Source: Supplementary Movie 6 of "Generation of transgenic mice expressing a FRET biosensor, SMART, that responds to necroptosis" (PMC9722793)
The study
The authors made transgenic mice that express SMART, a FRET biosensor built from a fragment of MLKL placed between the fluorescent proteins Ypet and ECFP. It is designed to change its FRET/CFP ratio when MLKL changes shape during necroptosis, a regulated form of necrotic cell death. They test it in isolated cells and in living animals.

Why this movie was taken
It shows the kidney of a living, anaesthetised SMART mouse injected intravenously with cisplatin (CDDP, 20 mg/kg), a drug that injures the kidney, and imaged on day 2 after injection. A companion movie shows an untreated mouse. Two-photon microscopy, CFP excited at 840 nm, 25x water-immersion objective. The paper identifies the imaged cells as renal proximal tubular cells; the tubules surround a lumen. Single panel, pseudocoloured by FRET/CFP ratio; no colour scale is shown, but by the usual convention warmer colours mean a higher ratio. The printed clock runs from 00:00 to 01:52, read as hours:minutes from the start of imaging (113 frames, about 1 min apart). No scale bar.

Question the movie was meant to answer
Over about two hours, do the shape of the tubules and the FRET/CFP ratio of their cells change, and if so where and when?

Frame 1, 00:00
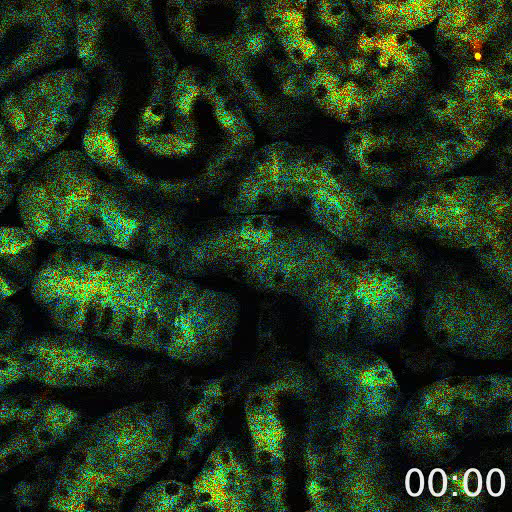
The movie looks into the kidney cortex, where coiled proximal tubules, each a single layer of epithelial cells around a lumen, reclaim salt, glucose and protein from the filtrate. The dark seams between them hold capillaries and interstitium. From other work, these cells take up cisplatin through basolateral transporters such as OCT2 (PMC9818342), so the drug concentrates in them, damaging DNA and mitochondria. Some injured cells die by necroptosis: RIPK3 phosphorylates MLKL, which changes shape, oligomerises and breaches the plasma membrane. In cultured cells SMART's FRET/CFP rise needs RIPK3 and MLKL and tracks oligomerised MLKL reaching the membrane (PMC6203740), so the experiment asks whether and when tubule cells cross that step on day 2.

At the start, the tubules are continuous epithelium with smooth outer borders, and their cells hold cytosolic biosensor around dark, round spots that are probably nuclei. Most show a low-to-intermediate ratio, though pixel noise makes small differences unreliable. The curved tubule has a wide, open lumen, and at least three others are open too: one beside it, one below the high-ratio group and one deeper in the field. The remaining tubules look filled across the section. One neighbouring group has a higher ratio and dark gaps between its cells, but a warmer tubule can also occur in an untreated kidney, so this alone does not mean injury. The intense specks beside it could be a dying cell, debris or autofluorescence.

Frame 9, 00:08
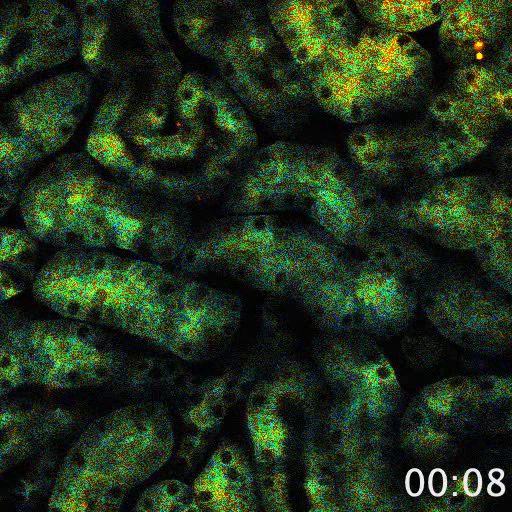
Several tubules are losing their lumens at once, while their outer borders and most nuclei stay in place. The dark gaps inside the high-ratio group fill within about five minutes. The lumen of the tubule below that group is largely gone by 00:08, and the lumens of the curved tubule and the one beside it, wide open until about 00:05, are narrowing. Biosensor-bearing material grows in from the walls while the tubules do not shrink, so the epithelial cells are probably swelling or bulging apically, perhaps as filtrate flow falls. The kidney alternates between two slightly different depths from frame to frame, but the lumens narrow in both, so a moving section does not explain it.

The ratio of most tubules stays low to intermediate. The high-ratio group looks more continuous and somewhat warmer, partly because its gaps have filled, so early MLKL activation there is only a guess. No cell visibly empties or bursts, as would be expected after MLKL has breached the plasma membrane. The intense specks beside the group persist without spreading.

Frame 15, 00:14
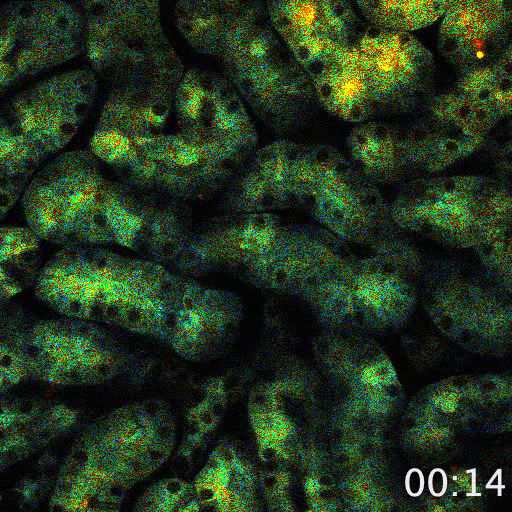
The tubule lumens keep closing. In the curved tubule and the tubule beside it, signal in the former lumen rises minute by minute from 00:08 to 00:14, leaving only thin dark slits, and the deeper tubule's lumen narrows from its upper end. The outer borders barely move and neighbouring nuclei stay in view, so the epithelium itself is taking up more of each tubule's cross-section. Swelling or apical blebbing of injured cells would do this; falling filtrate flow could contribute, although flow loss alone should let the whole tubule shrink.

The high-ratio tubule group is also diverging from its neighbours. Its warm-coded signal gathers into a few strong patches in the tubule interior by 00:09 and stays through 00:14, while most other tubules keep their low-to-intermediate ratio, so a field-wide shift cannot explain it. MLKL activation in a susceptible segment is a reasonable guess, but apical autofluorescence could contribute. These cells keep dark round nuclei and smooth basal borders, so none has visibly ruptured. One of the two nearby specks fades into a diffuse warm haze, probably leaving focus.

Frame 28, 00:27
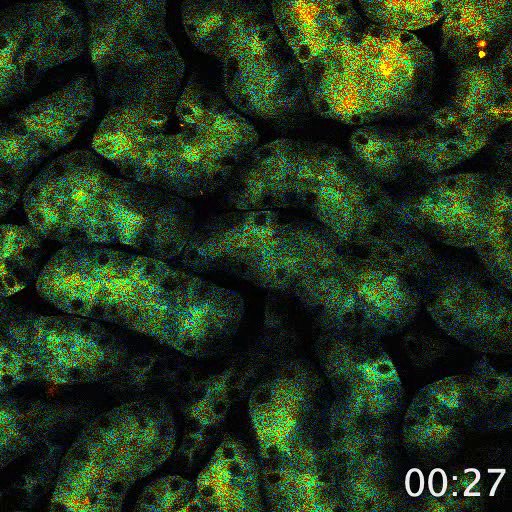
Lumen closure is now complete in the tubules that began open. The curved tubule shows a dark slit once more at 00:16, then is filled from about 00:18; the tubule beside it fills by about 00:19, and the deeper tubule loses its lumen by 00:25. The straight tubule's nuclei switch between two sets as the kidney alternates in depth, yet the lumens are filled at both depths, so tissue change and not section drift is the better explanation. In rat kidneys reperfused after ischaemia, lumens narrowed within 10 minutes as brush borders were lost (PMC8050301); a similar apical disruption is possible here, but no brush-border or flow marker shows it.

The epithelium still holds its biosensor, with no cell visibly emptying or bursting. The high-ratio group stays warmer than its neighbours; its patches flicker with depth, but its upper patch creeps upward. Neighbours do not follow, so nothing suggests spread from cell to cell. The faded speck returns as a compact body by 00:23, so it had left focus rather than dispersed.

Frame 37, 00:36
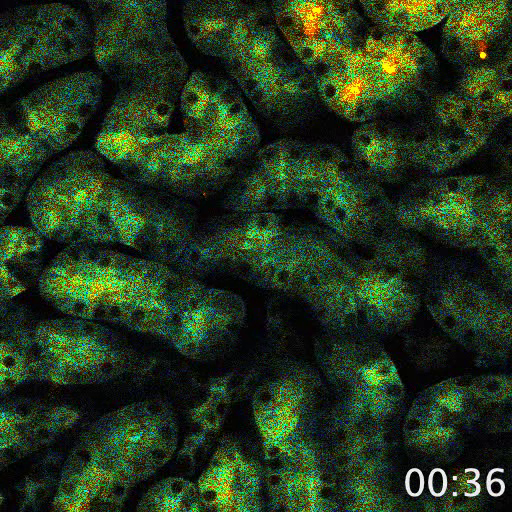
The high-ratio tubule group is slowly becoming warmer, although its patches also flicker. One patch is intense at 00:28, diffuse at 00:30 to 00:35 and intense again at 00:36, and nuclei in the arched tubule nearby and the tiny speck in the curved tubule's notch switch with it, so the kidney is moving between two depths. Compared at the same depth, however, two of the patches are warmer than at 00:15. Such a slow climb fits a ratio rise in a few cells, possibly early MLKL activation, or material gathering at their apical side; a fixed structure coming in and out of view would not climb.

The closed lumens stay closed at both depths. Tubule cells keep smooth basal borders, round excluded nuclei and cytosolic biosensor, and no cell empties or detaches. Most other tubules do not warm, but a faint warm focus appears on the straight tubule's central axis by 00:36.

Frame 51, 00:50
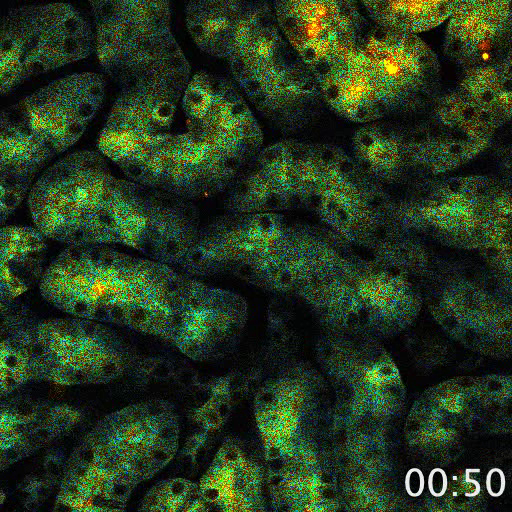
The straight tubule is developing a warm focus along its central axis, where its cells' apical surfaces meet. It is faint at 00:36 to 00:38 and clearly stronger by 00:48 to 00:50. It is weak whenever the kidney slips to its other depth, as at 00:43 and 00:49, but within the favourable depth it grows, so depth explains its flicker and not its rise. An increasing FRET/CFP ratio at the apical side is possible, perhaps with early MLKL activation; apical vesicles or luminal material accumulating would look similar, and the cells around it remain intact.

The high-ratio tubule group's upper and lower patches have levelled off at a warmer value than at the start, and a third is weaker after 00:43. At 00:43 many nuclei change together and the earlier pattern is back by 00:45, as expected from kidney motion. Tubule cells keep smooth basal borders, round nuclei and cytosolic biosensor, and the lumens have not reopened.

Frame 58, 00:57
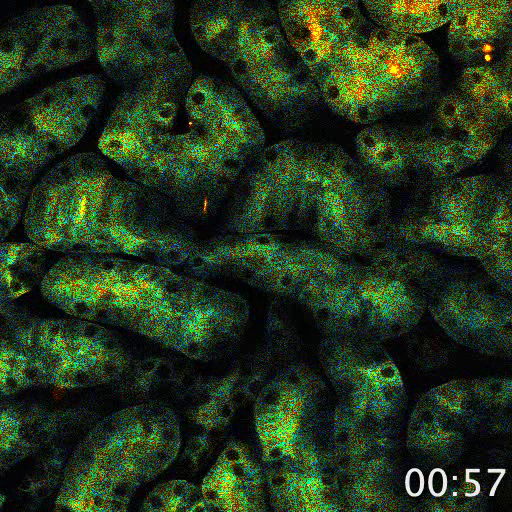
The straight tubule's warm apical focus continues to strengthen, reaching its highest level so far at 00:52 to 00:56. It is strong at 00:50, 00:52, 00:55 and 00:56 but weak at 00:51, 00:54 and 00:57, when a nucleus at the curved tubule's edge and the speck in its notch sharpen and the paired specks near the high-ratio group separate. The kidney is thus alternating between two depths. This explains the flicker, but the focus was not there at this strength in matching sections before 00:36, so it is not simply a fixed structure coming into view. A local ratio rise or growing apical material both remain possible.

The epithelium is otherwise intact, with excluded nuclei and cytosolic biosensor, and none of its cells visibly bursts or sheds. The widening of the tubule below the curved one at 00:57 is not swelling: a speck at the same level is drawn into a line, and other tubules are squeezed or stretched at 00:55 and 00:56, so the living kidney probably moved, perhaps with breathing. The high-ratio group stays warm without recruiting its neighbours.

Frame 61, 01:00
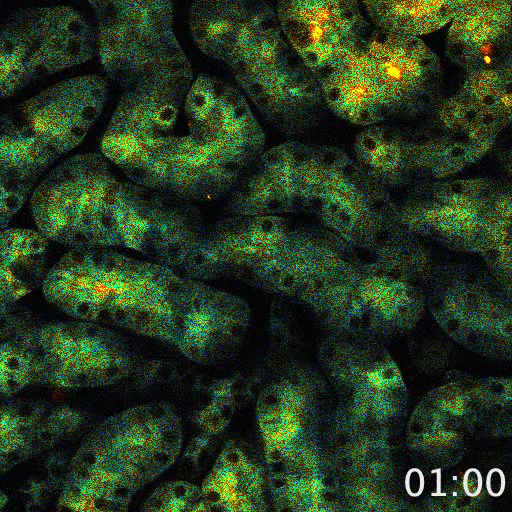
The tubule cells are still intact at one hour, with smooth basal borders, excluded nuclei and cytosolic biosensor, and none visibly bursts or sheds. The tubule below the curved one regains its shape at 00:58, is drawn out again at 00:59 and recovers by 01:00. Epithelial cells could hardly swell and recover that fast, so this supports tissue movement during the scan.

The straight tubule's warm axial focus is back from 00:58 to 01:00, together with a clear row of nuclei along one basal side, as the kidney returns to the favourable depth. It is about as strong as at 00:55, so its rise has paused. The nuclei place the warm signal toward the cells' apical side, where brush border and endocytic vesicles lie; apical or luminal material may contribute, but a raised biosensor ratio there is not excluded.

The high-ratio group's patches look stronger by 01:00, but within their recent fluctuation, and neighbouring tubules do not yet follow.

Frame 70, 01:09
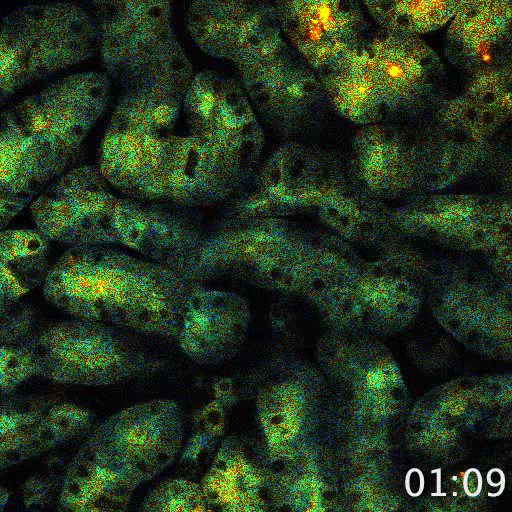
The tubule epithelium remains intact to 01:09, with excluded nuclei, smooth basal borders and cytosolic biosensor; no cell visibly bursts or sheds. At 01:06 the straight tubule's basal cells and nuclei are drawn out, but they regain their shape by 01:08. Reversal that fast fits kidney motion during the scan, not swelling.

Between 01:08 and 01:09 the section probably jumps to a further depth. The straight tubule's row of nuclei disappears and its far end becomes a separate round profile, as a bending tubule would when cut differently, while nuclei at the curved tubule's folds vanish too. The elongated dark slot in that tubule is probably a motion-stretched nucleus, not a new lesion.

The straight tubule's warm focus weakens at 01:05 to 01:07, in the less favourable depth, but persists at 01:09 without those nuclei. It therefore extends through some depth along the apical axis, as a true ratio difference in these cells or a band of apical material would. The high-ratio group's patches persist, one stronger at 01:09, without clear warming next door.

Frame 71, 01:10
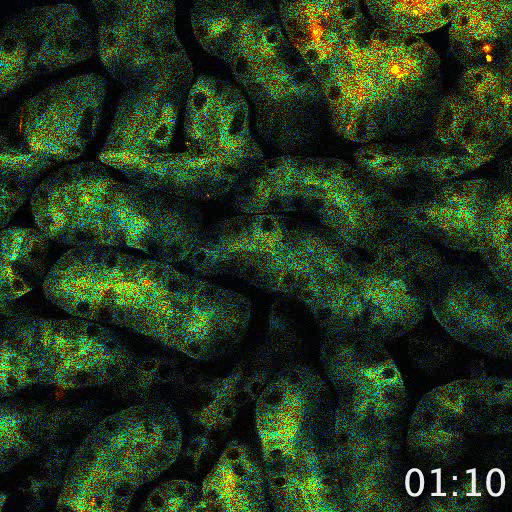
The tubule epithelium remains intact at 01:10, and the depth change I inferred at 01:09 has largely reversed. The straight tubule's round end profile rejoins its shaft as one continuous tube, and nuclei reappear along its basal side. Cells could not remodel a tubule within a minute, so this supports the kidney moving back through the section.

The curved tubule has not been pinched or torn, although its limbs now meet a flattened band of epithelium at a sharp edge. The tubule beside it is cut at the same level, and nuclei just above are stretched, so the kidney probably moved mid-scan, perhaps with a breath.

The high-ratio group's warm signal is broader and less concentrated in patches, while nuclei show near its basal border. The straight tubule's warm signal likewise spreads along its axis. Both changes accompany the new depth, so neither demonstrates fresh MLKL activation; no cell visibly ruptures or sheds.

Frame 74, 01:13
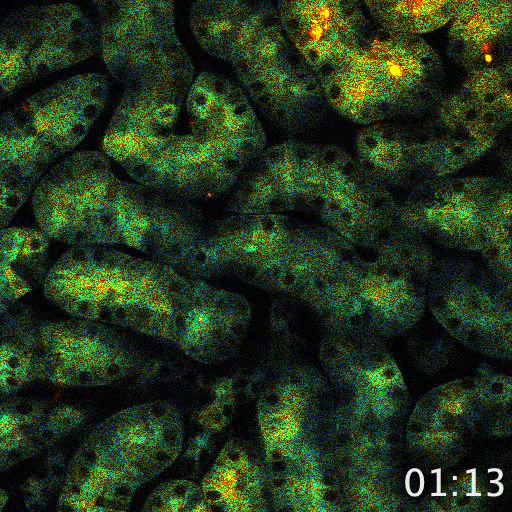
Two tubules deeper in the field are beginning to raise their FRET/CFP ratio: in each, a small patch in the tubule interior is slightly warmer at 01:11 to 01:13 than it was during the first hour. The shift is small, but the sites lie in different tubules away from the high-ratio group, so it is not that group spreading to its neighbours. Early MLKL activation at separate sites is possible; apical material could look the same.

The tubule epithelium is still intact. The curved tubule's two limbs and connecting bend are one smooth, continuous tube again by 01:11, so it was never torn, and the nuclei stretched at 01:10 are round again, which fits tissue motion, not cell injury. No cell visibly loses its biosensor or sheds.

The high-ratio group's warm signal is concentrated again, with one patch in the same place as before and strong from 01:11 to 01:13. The straight tubule's warm signal runs along its axis above a row of basal nuclei, about as strong as at 01:00. Most other tubules remain at a low-to-intermediate ratio.

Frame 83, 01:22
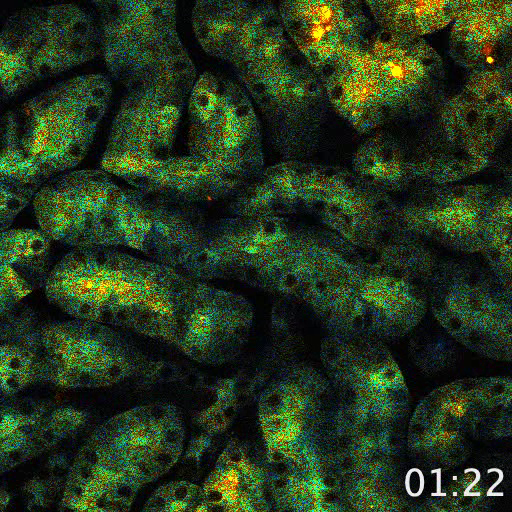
The FRET/CFP ratio is now rising at several separate sites. The two warm patches in deeper tubules strengthen steadily from 01:13 to 01:22, a tubule below the straight one begins to warm, and the straight tubule's axis, until now warm mainly at one depth, is also warm at the other by 01:16. A rise seen at both depths is unlikely to be a section effect. It fits patchy MLKL activation in cells that differ in drug load or readiness, though apical material or altered biosensor chemistry remain possible.

The cells keep excluded nuclei and smooth basal borders, and none visibly bursts or sheds. The curved tubule's deeper notch and longer limbs at 01:22 are not lumen opening, because neighbouring profiles at that level are drawn out too. The tubule below it at 01:18 and the straight tubule at 01:20 were stretched and then recovered, as expected from kidney motion.

The high-ratio group's patches weaken at 01:16 and 01:18 and return in place from 01:19, around a slip in depth and a motion-distorted frame; they are not rising further.

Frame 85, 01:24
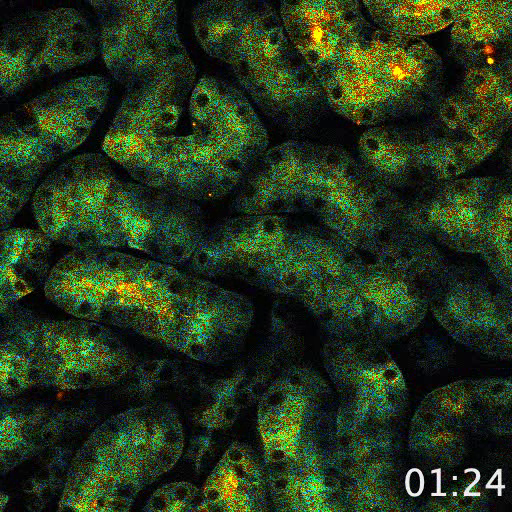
The scattered ratio rises persist as the section changes depth, which strengthens the case that they lie in the tissue. At 01:24 a nucleus sharpens beside the curved tubule's notch, the speck in that notch appears and the paired specks separate, all marks of the other depth. Yet the straight tubule's axis stays warm there, warmer than in the same section at 01:16, and the warm patches in the deeper tubules stay too.

The epithelium remains intact to 01:24: its cells keep smooth basal borders, excluded nuclei and cytosolic biosensor, and none visibly bursts or sheds. The curved tubule's notch shortens again by 01:23, confirming that its lumen had not opened.

A tiny speck at the high-ratio group's basal border and a more compact one between deeper tubules also show up now; interstitial cells or debris coming into focus explain these better than several simultaneous deaths. The high-ratio group's two main patches stay intense at this depth as well, so persistent apical or lysosomal material, or a stably high ratio, fits them.

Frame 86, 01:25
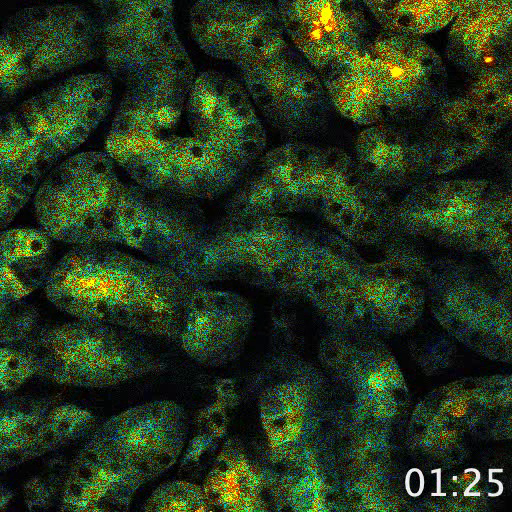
The tubule epithelium stays intact at 01:25, but the section has probably jumped to another depth, as it did at 01:09. The straight tubule's end again appears as a separate round profile beside a shorter shaft, and different nuclei come into view in the curved tubule and its neighbours. Cells could not rebuild a bend within a minute. The specks beside the curved tubule, in its notch and between the deeper tubules all vanish together, which supports the reading that they were bodies passing through focus, not new deaths.

The high-ratio group's upper patch resolves into several intense granules, and its lower patch is compact and bright. Granules fit lysosomes, apical vesicles or luminal material better than a uniform cytosolic MLKL response. The warm patches in the deeper tubules are broader and less granular, and they and the straight tubule's warm axis survive this third section, so their raised ratio extends through the cells. The surrounding cells keep their biosensor and basal borders, and none visibly ruptures, while most other tubules stay at a low-to-intermediate ratio.

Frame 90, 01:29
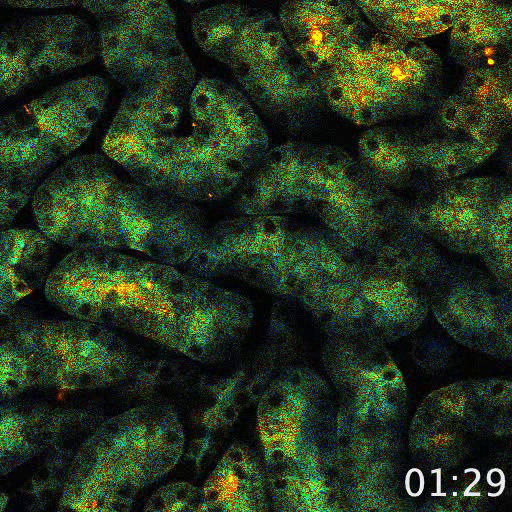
Cells at the outer bend of the curved tubule, and in the deeper tubule whose lumen closed early, begin to warm between 01:25 and 01:29. In the bend the change is still slight; in the deeper tubule a warm band crosses the cell layer to its basal border. Both tubules have a closed lumen and intact outlines, so these cells may be starting to activate MLKL while their epithelium still holds together. The patches already warming in other deeper tubules and along the straight tubule's axis are stronger too.

The depth jump at 01:25 reverses meanwhile. The straight tubule's end begins to rejoin its shaft by 01:26 and forms one continuous tube with basal nuclei by 01:29; its distortion at 01:27 is gone a minute later, so it was kidney motion, not swelling. The high-ratio group's granules persist through 01:28 and become more compact at 01:29 as the speck in the curved tubule's notch reappears, which favours fixed lysosomal, apical or luminal material there. A warm interstitial body, which comes and goes with depth, is probably an autofluorescent cell or debris. No tubule cell visibly empties or sheds.

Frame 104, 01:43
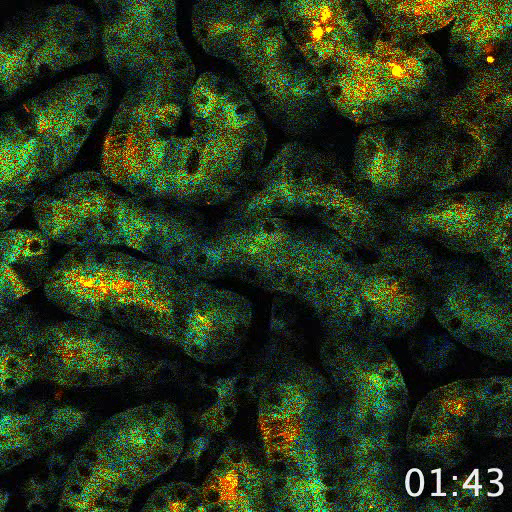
The FRET/CFP ratio now rises across many tubules, the clearest functional change in this movie. Cells at the curved tubule's bend and in the deeper tubule, slightly warm at 01:29, become much warmer by 01:43. The other deeper patches and the straight tubule's axis strengthen, and new patches appear in the arched tubule, at the straight tubule's far end, in the branching tubule beyond it and in the tubule beside the high-ratio group. Strongly warm-coded tissue outside that group roughly doubles, while some tubules do not change at all, so neither bleaching nor a field-wide drift explains it. MLKL activation in scattered cells fits best.

In the bend and the deeper tubule the signal fills the cell layer to its basal border, as a cytosolic biosensor should, and it is present at both depths. These cells also dim as their ratio rises, the bend to about 70% of its brightness at 00:50. Lost biosensor could do this, but so could a dimmer CFP donor. The bend's sudden enlargement at 01:43 is motion, since a nucleus is stretched too. No cell visibly ruptures, so membrane breach remains unproven.

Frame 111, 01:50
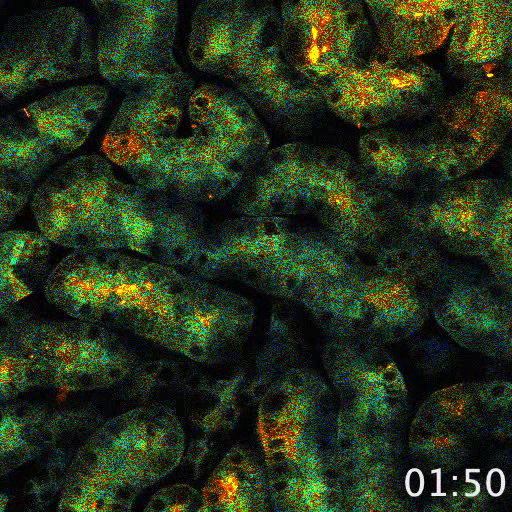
The raised FRET/CFP ratio at the curved tubule's bend is a change within individual cells. The warm area covers about one or two cells, with a sharp edge against low-ratio neighbours and a dark nucleus inside, and it strengthens from 01:44 to 01:50 at both depths. The cells are now about a third dimmer than at 00:50, so they may be losing biosensor, although a fall in CFP as FRET rises is an alternative. The deeper tubule's cells warm further in parallel.

Elsewhere the patches in the arched, branching and straight tubules keep rising, and the tubule beside the high-ratio group turns diffusely warm. By about 01:50 the curved tubule's opposite limb starts to warm too. That limb is not adjacent to the bend, so new cells are crossing the threshold at scattered places; no front moves from neighbour to neighbour. Patchy MLKL activation is plausible, as necroptosis is decided cell by cell, but altered biosensor chemistry could also raise the ratio.

No cell visibly swells, empties or sheds. The bend's enlargement at 01:43 vanishes by 01:44, confirming motion, and the high-ratio group's elongated upper patch at 01:50 has the same cause.

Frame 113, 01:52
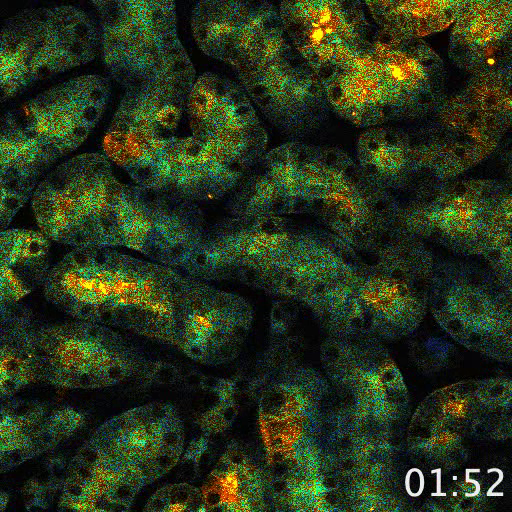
The movie ends with the FRET/CFP ratio still rising in patches across many tubules, while the epithelium stays in one piece. The cells at the curved tubule's bend and in the deeper tubule are the warmest cell-wide sites. The curved tubule's opposite limb has warmed within the last few minutes, and the arched, branching and straight tubules and the tubule beside the high-ratio group all carry warm patches. By 01:51 the section has probably changed depth again, since the straight tubule's rounded end separates and the notch speck disappears, yet the patches remain. The high-ratio group's upper patch is granular again, confirming that its stretching was motion.

Tissue strongly warm-coded outside that group has grown from about 0.2% at the start to 9%, while some tubules have not changed. In the untreated companion kidney no comparable patch arises in over two hours. This fits spreading, patchy MLKL activation after cisplatin, with cells entering it at different times. The lumens that closed in the first 25 minutes have not reopened. No cell visibly ruptures or sheds, so completed necroptosis is not shown.

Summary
Proximal tubule cells reclaim solutes from filtrate and take up cisplatin, which injures them. In necroptosis, RIPK3 phosphorylates MLKL, which breaches the plasma membrane; in cultured cells SMART's FRET/CFP ratio rises as oligomerised MLKL reaches the membrane (PMC6203740).

Two changes occur in sequence. First, several open lumens fill: gaps in the high-ratio group within about five minutes, the lumens of the curved tubule and those near it by about 00:19, and a deeper tubule's by 00:25. Outer borders hardly move and the lumens never reopen. Second, the ratio rises in patches. It climbs early in the high-ratio group and levels off by about 00:45, appears along the straight tubule's apical axis from about 00:36, in two deeper tubules from about 01:10, and at the curved tubule's bend and a further deeper tubule from about 01:25–01:29. By 01:52 many tubules carry warm patches. Tubules stay continuous; no cell visibly ruptures or sheds, although the warmest cells dim. Brief stretching, as at 01:10, was motion.

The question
Yes, both change. Tubule shape changes first: lumens are lost in the first 25 minutes. The kidney alternates between two depths throughout, but lumens close at both, so section drift is not a sufficient cause. Because outlines do not shrink, swelling or apical bulging of cells is likelier than simple collapse from lost flow.

The ratio rises later and locally. Strongly warm-coded tissue outside the high-ratio group stays near 0.2–0.4% for over an hour, then reaches about 2% at 01:25 and 9% at 01:52, while some tubules never change. In the untreated companion movie, open lumens stay open and no patch warms over 2 h 18 min, so imaging alone does not produce this. That links the changes to cisplatin, but with one field of each kind it does not prove the cause. MLKL activation is plausible; membrane rupture is not shown.

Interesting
1. One or two cells at the bend reach a high ratio in about 25 minutes while adjacent cells stay low, and the opposite limb follows some 20 minutes after they begin. Cells may cross an MLKL threshold individually, perhaps through differing RIPK3 levels or drug load. I am confident in the mosaic, less in its cause. The bend cells also lose about a third of their brightness, by leakage or by donor dimming. Test with RIPK3-deficient SMART mice, separate CFP and FRET channels, phospho-MLKL staining and a membrane-impermeant dye.

2. The high-ratio group's intense granules, and the band along the straight tubule's apical axis, may be different things. The granules last and could be lysosomes, vesicles or debris; the band grows with time at both depths, so a fixed autofluorescent structure does not explain it. Test by imaging cisplatin-treated mice lacking SMART, with a lysosomal dye and filtered dextran.

3. Lumens close an hour before the broad ratio rise. In reperfused rat kidneys lumens also narrow within 10 minutes as brush borders are lost (PMC8050301). Early swelling or failing flow might precede MLKL activation or share its cause; anaesthesia or surgery in an injured kidney might trigger it. I am confident in the order, not in a causal link. Test with z-stacks, a filtered tracer for flow, and more animals.

